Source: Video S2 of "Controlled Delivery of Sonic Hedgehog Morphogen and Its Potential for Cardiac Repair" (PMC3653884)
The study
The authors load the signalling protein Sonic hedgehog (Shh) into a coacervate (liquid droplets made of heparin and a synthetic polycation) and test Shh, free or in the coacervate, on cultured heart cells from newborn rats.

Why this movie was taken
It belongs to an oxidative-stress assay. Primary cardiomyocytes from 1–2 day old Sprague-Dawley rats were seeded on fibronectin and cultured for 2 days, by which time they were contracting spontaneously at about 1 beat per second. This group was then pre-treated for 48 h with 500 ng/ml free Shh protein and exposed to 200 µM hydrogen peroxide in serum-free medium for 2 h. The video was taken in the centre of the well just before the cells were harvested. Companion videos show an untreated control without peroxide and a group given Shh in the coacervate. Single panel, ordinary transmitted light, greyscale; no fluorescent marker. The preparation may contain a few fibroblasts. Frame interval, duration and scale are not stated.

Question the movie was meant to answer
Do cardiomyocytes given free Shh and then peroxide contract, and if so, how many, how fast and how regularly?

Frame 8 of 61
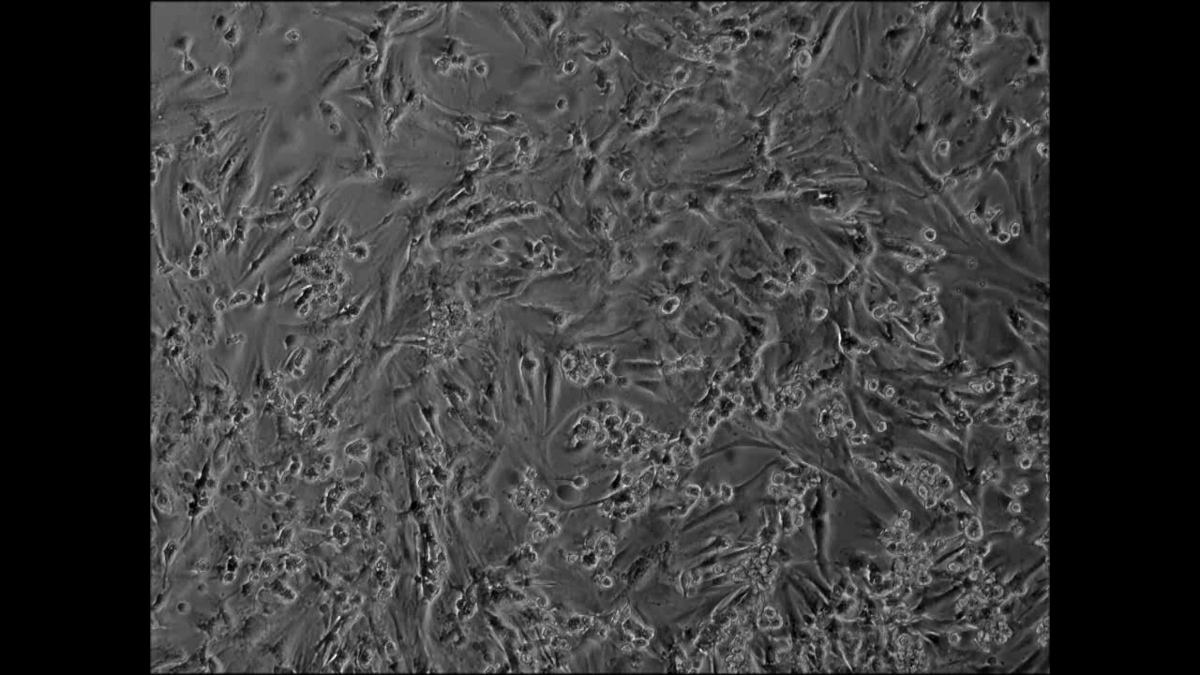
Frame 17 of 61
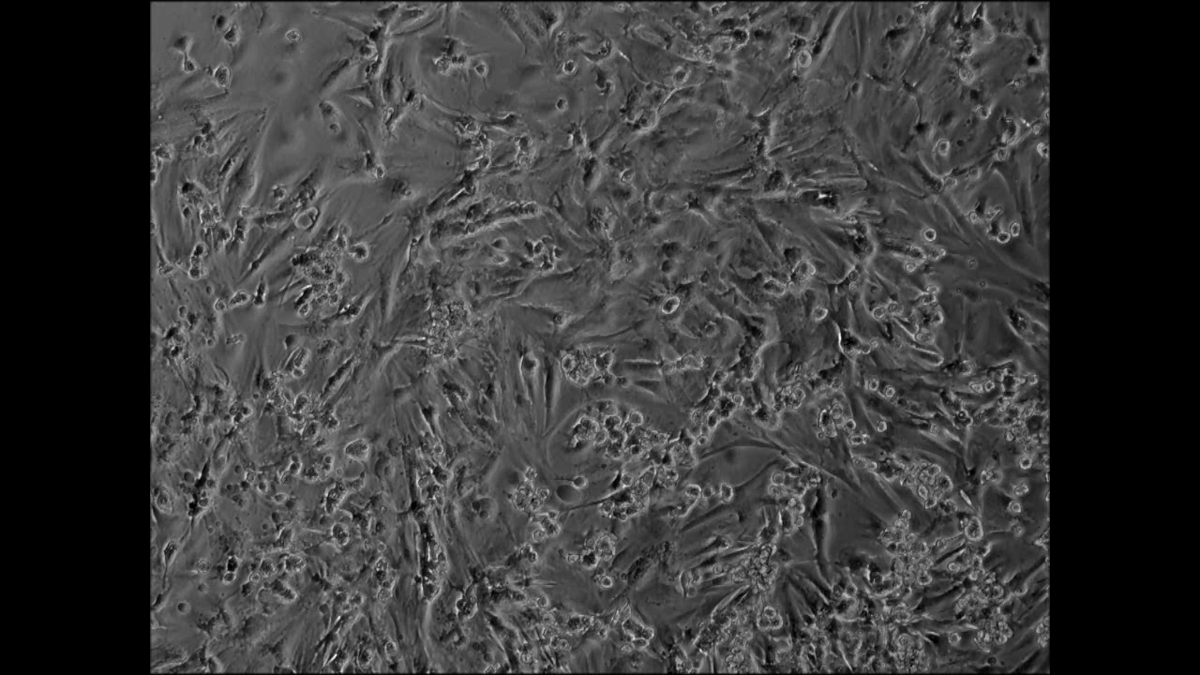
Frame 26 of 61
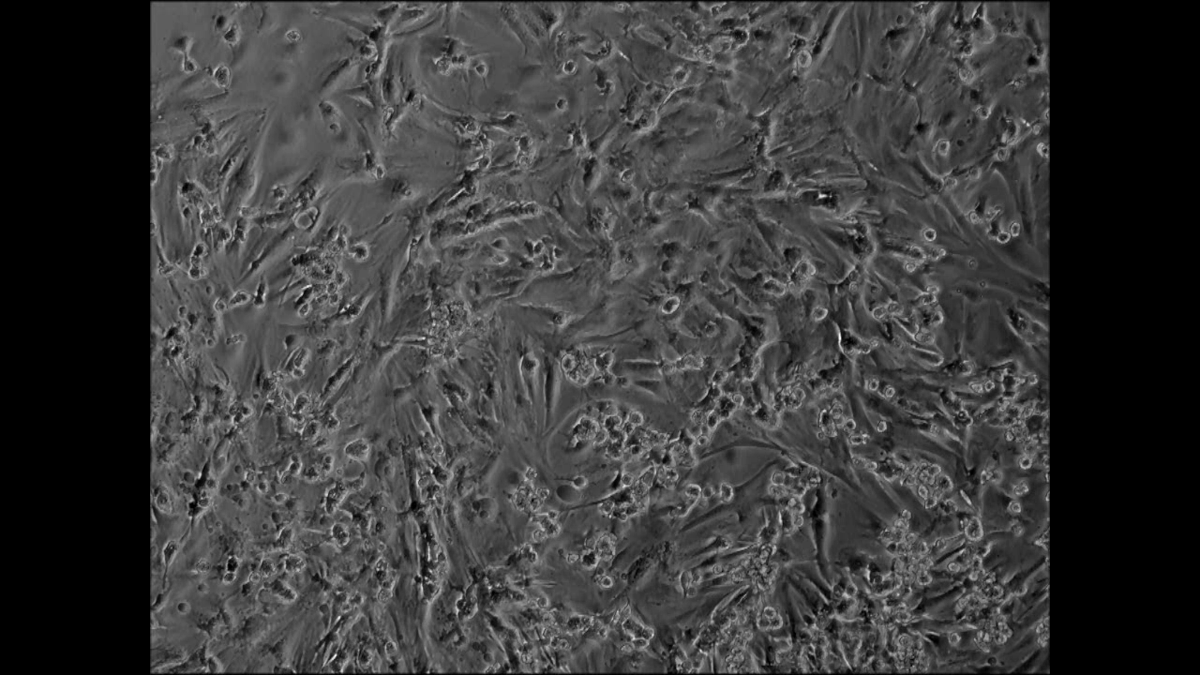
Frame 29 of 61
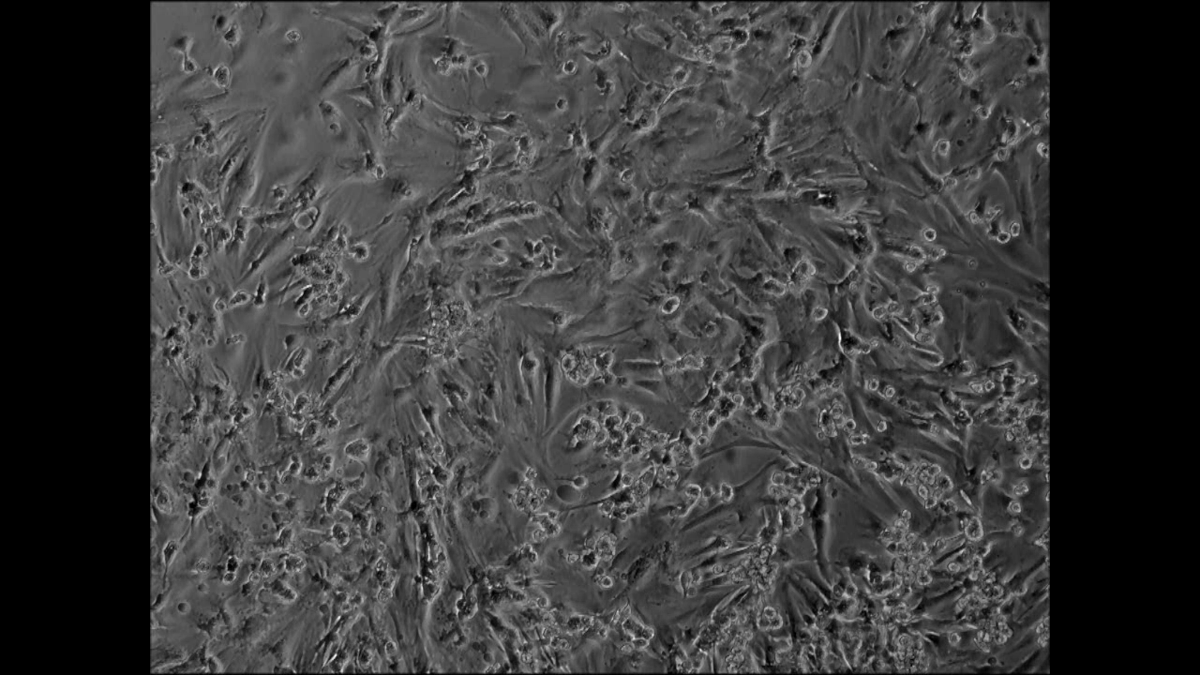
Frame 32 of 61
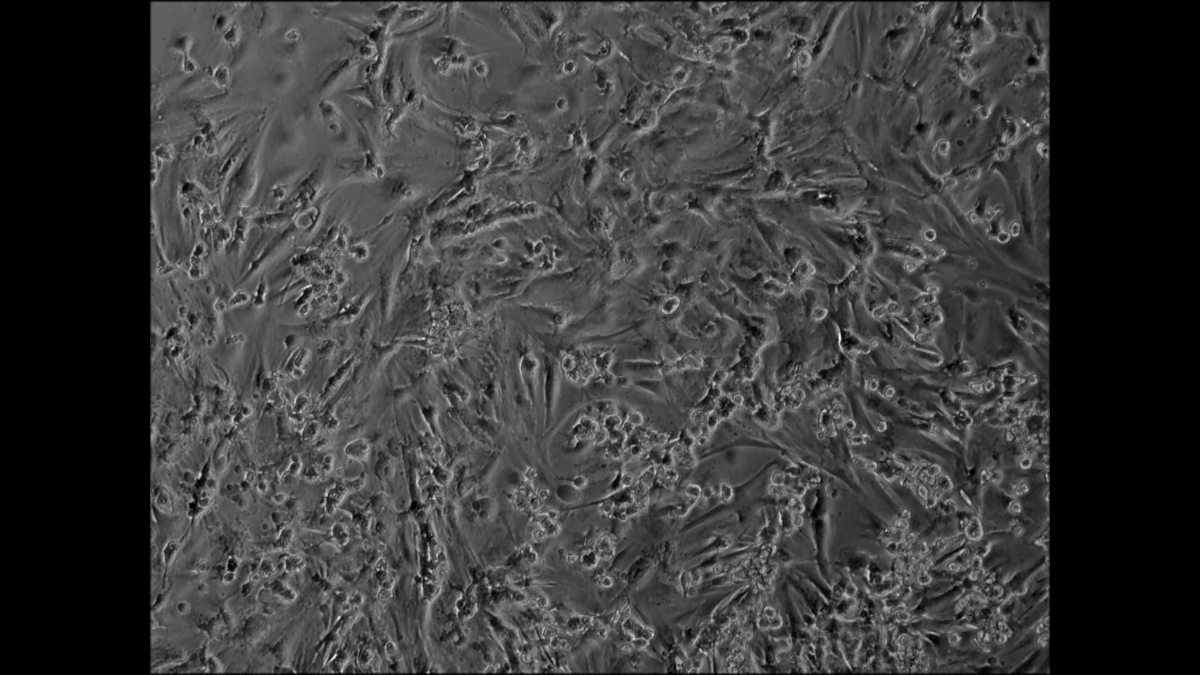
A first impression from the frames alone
Isolated cells quiver faster than the beating group and out of step with one another. Seen: the best defined sites reverse about every 9 or 14 frames, continue through the pauses of the marginal group, and leave neighbouring cells still. The untreated companion shows very little such motion between beats, while the coacervate companion also shows it. Known: oxidised ryanodine receptors can leak calcium and give spontaneous waves, and blocking connexin43 desynchronises newborn myocytes. Inference: this could be independent firing or calcium waves in uncoupled cells. Passive wobble of loosely held cells remains possible, and new images arrive only every third frame, so the periods are coarse.

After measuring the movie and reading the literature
Scattered heart cells twitch fast and independently
In this one peroxide-treated field an edge patch of heart cells still beats together slowly while about eleven scattered spots twitch about two to three times faster on their own timing, which refines the authors' own statement that these cells beat "rapidly and irregularly".

What cannot be tested comes first: there is no peroxide-only movie, no calcium or voltage signal, one field per group, and a new image only every third frame. Cause and mechanism are therefore inference.

What is seen is clear. A healthy newborn heart-cell layer contracts as a sheet. Here only a bottom-edge patch does, peaking at frames 26 and 56. Elsewhere eleven spots, roughly cell-sized, move on other schedules, for example at frames 11, 20, 29, 41, 53, or at 11, 23, 35, 47. None correlates above 0.33 with the patch, and they agree with one another no better than time-shifted copies (median 0.19, surrogate 0.15-0.24). Eight of eleven are periodic after correction for multiple testing; three are not; none of 300 quiet patches passes.

In the coacervate companion forty fast spots are equally uncorrelated, though only 17 of 40 pass the periodicity test. The untreated control is dominated by one beat (median correlation 0.98). It is not free of exceptions: with the shared beat removed, three weak off-beat spots remain in its sparse upper margin, against 12 and 35 in the treated fields by the same procedure. All eleven treated sites, pasted into the control, were recovered, so the control's low count is not blindness.

The likeliest account is ordinary: poorly coupled myocytes beat at private rates. Isolated mouse myocytes show widely scattered intervals, 63% shorter than the fastest cluster, and untreated rat monolayers show more activation sites where connexin-43 is lower. Calcium waves remain possible but unresolvable. Passive wobble and compression artefact are unlikely for the eight periodic spots. The control's off-beat spots warn that some independence needs no peroxide.

Measurements against a stronger reading: an apparent lag between two neighbours is not significant (p=0.17); nearness does not predict similarity in the coacervate field; flow-based timing is less regular than intensity timing; and irregularity within a cell cannot be separated from coarse sampling.

The paper already says that cells in Videos S2 and S3 beat rapidly and irregularly. Figure 4 gives only caspase-3 and Figure S1 only preparation purity. The small addition is spatial: in this field the irregularity is largely disagreement between spots, most of them rhythmic, beside a patch that stays synchronous. Open-literature searches found no paper mapping that mixture after peroxide. Real, mostly reported already, low interest.

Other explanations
1. Spontaneous calcium-release waves in oxidised cells, about 20%, may co-occur. For: peroxide; the main motion mode holds less variance at fast sites (0.31-0.64) than at two beating sites (0.70-0.88). Against: a weaker signal lowers this too, and wave travel within a cell cannot be tested at this sampling. Needs calcium imaging.
2. Passive wobble of loose or dying cells, about 6%. For: several spots lie on dark granular material; 3 of 11 lack proven rhythm. Against: 8 of 11 periodic, no common motion, no drift. Blebbistatin test impossible here.
3. Codec or noise artefact, about 2%. Against: 0 of 300 quiet patches pass; fixed places; synthetic recovery 11 of 11.
4. Subharmonic of the edge beat, about 2% as a general account. For: cell 483,390 at about 15 frames is near 2:1 with the 30-frame beat (r 0.33; 0.45-0.50 in another trace). Against: 9-12 frame sites show no such lock.

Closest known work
PMC3653884 (opened): same movie, rapid irregular beating; lacks site-by-site timing.
PMC8178324 (passages opened), nearest independent work: isolated mouse cardiomyocytes have scattered, often shorter intervals than clusters, measured from video; no peroxide, cells deliberately dispersed. Left as new: only the mixed arrangement in a peroxide-treated rat layer.
PMC4452796 (passages opened): untreated neonatal rat monolayers show multiple activation sites and instability with lower connexin-43 on soft substrate; calcium mapping, no peroxide.
PMC9852550 (passages opened): neonatal rat monolayers after ischaemia-reperfusion, and under the oxidant diamide, show mitochondrial instability and re-entry arrhythmia; re-entry, not independent single-cell beating.
PMC9866089 (passages): receptor-deficient embryonic myocytes beat faster, but coupling increased.
PMC2376857 (passages): doxorubicin slows beating. PMC3942100 (word search only): peroxide apoptosis; nothing on beating in the hit passage.
PMC9541716: abstract opening only.

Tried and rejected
Linked pair 824,196 / 856,245 (r=0.66 one image later): dropped, phase-randomised p=0.17. Near pairs more alike than far: no in S3 (0.36 vs 0.38), only 2 near pairs in S2. Raw fast-band power against the control: misleading, because the sharp control beat carries harmonics; replaced by quiet-window counts and removal of the shared beat. "Control has none": withdrawn, 3 weak off-beat sites. Wave versus whole-cell twitch: inconclusive. Optical-flow timing is less regular than intensity timing, e.g. 856,245 gives 9,12,6 by flow but 9,9,12,9 by intensity; this weakens exact timing. Peroxide as cause: cannot be tested.

